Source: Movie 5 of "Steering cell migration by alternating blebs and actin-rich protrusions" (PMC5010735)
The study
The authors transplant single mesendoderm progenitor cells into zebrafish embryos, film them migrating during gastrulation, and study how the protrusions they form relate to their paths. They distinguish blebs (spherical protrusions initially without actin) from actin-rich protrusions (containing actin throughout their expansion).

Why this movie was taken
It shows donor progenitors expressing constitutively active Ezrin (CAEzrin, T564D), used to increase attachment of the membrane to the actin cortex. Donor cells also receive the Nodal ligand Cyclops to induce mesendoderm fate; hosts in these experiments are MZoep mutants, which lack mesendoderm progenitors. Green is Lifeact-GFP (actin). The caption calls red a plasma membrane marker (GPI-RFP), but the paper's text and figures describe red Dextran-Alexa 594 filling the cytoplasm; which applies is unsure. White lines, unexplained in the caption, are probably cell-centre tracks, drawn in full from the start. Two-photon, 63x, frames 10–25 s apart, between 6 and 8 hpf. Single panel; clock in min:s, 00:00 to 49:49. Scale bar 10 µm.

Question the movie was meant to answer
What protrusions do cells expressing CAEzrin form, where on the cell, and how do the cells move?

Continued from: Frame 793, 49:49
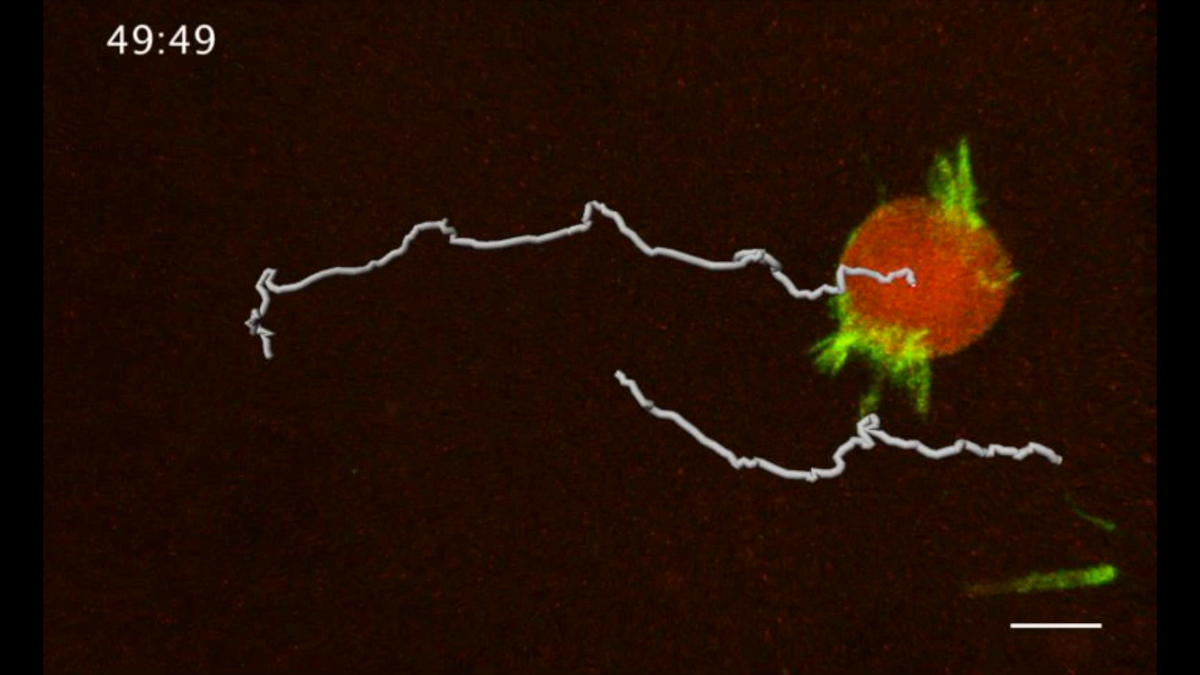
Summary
Each transplanted progenitor migrates by building actin-rich protrusions, gaining traction through some of them, then dismantling and replacing them. The neighbour cell re-aims its front by 02:46, then travels about 36 µm by 20:35 (roughly 2 µm/min), even as rival fronts form on its flank and rear (11:58–21:59). Its body then moves out of view.

The first cell soon has opposed processes and makes no forward progress until a cortical actin cap becomes its front (06:40–10:34) and its tail reels in by about 11:24. It then cycles: it rebuilds a front from a cortical patch (17:31–20:35), runs at up to 4 µm/min (20:35–21:59), nearly stalls without a forward protrusion (23:56–28:23), and runs again with an aligned front (30:37–32:33). It next loses that front, slips back more than 2 µm toward a rear lobe (35:54–37:17), and restarts. By 49:49 it has opposed spiky domains but has covered about 70 µm net. Traction and tail release are inferred from shape and timing, since adhesion and force are not visible.

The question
The movie answers this partly. It clearly shows that these CAEzrin cells form actin-rich protrusions: spiky fans, broad lobes and long slender processes containing Lifeact as they grow (02:46, 20:35, 32:33). No clear bleb appears in the first cell over 50 minutes, or in the neighbour's visible part. In the study's companion movies, Lifeact-free bulges lasting roughly 15–40 s are frequent in an ezrin-morphant cell and occasional in a control cell, so blebs of that size should mostly have been caught at this movie's 17 s interval; smaller or briefer ones could be missed. That agrees with earlier work in which weakening membrane–cortex attachment increased blebbing [PMC2994655]. Protrusions form at the front (11:58, 32:33) but also on flanks and rear (20:35, 49:49), often from cortex already rich in actin. Both cells still make persistent net progress in broadly the same direction, with pauses and turns. Control companion cells also make off-axis spiky protrusions and pause, so neither is peculiar to CAEzrin. A few cells cannot show how far CAEzrin changed bleb frequency, protrusion placement or migration, and host tissue movement is not measured.

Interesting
1. Protrusions often lose basal Lifeact before they retract or the body slows (11:58–12:48, 33:24–38:07, 42:35–44:31). Local actin disassembly could uncouple the front from the body. Moderate confidence, because some thin-based processes coincide with advance (16:42–19:12). Laser-cutting or locally inhibiting actin at the base, with a myosin reporter, would test this.

2. Bodies sometimes advance as a tail is absorbed (10:17–11:58, 26:09–26:59, 40:54–42:35). Rear attachment may limit speed. Moderate to low confidence, since forward pull could also release the tail. Cutting tails, or imaging cadherin and tension sensors, would separate the causes.

3. Rear processes can grow actively while the cell moves the other way (21:59–23:56, 46:45), and once the front is lost a rear lobe may draw the body back (35:54–37:17). Permanent membrane–cortex attachment may weaken the front's dominance, or these cells may normally explore this way, as the control cells' off-axis protrusions suggest. Growth and backward slip are fairly sure, the cause uncertain. Wild-type Ezrin and uninjected donors, with Rac and PI3K reporters, would test it.

4. The neighbour's projected outline lengthens from about 16 to 23 µm and its area grows by more than half by 21:59. Stretching and flattening against host tissue are likelier than growth on this time scale, but swelling is not excluded. Low confidence in the cause; volume from the full image stack would settle it.

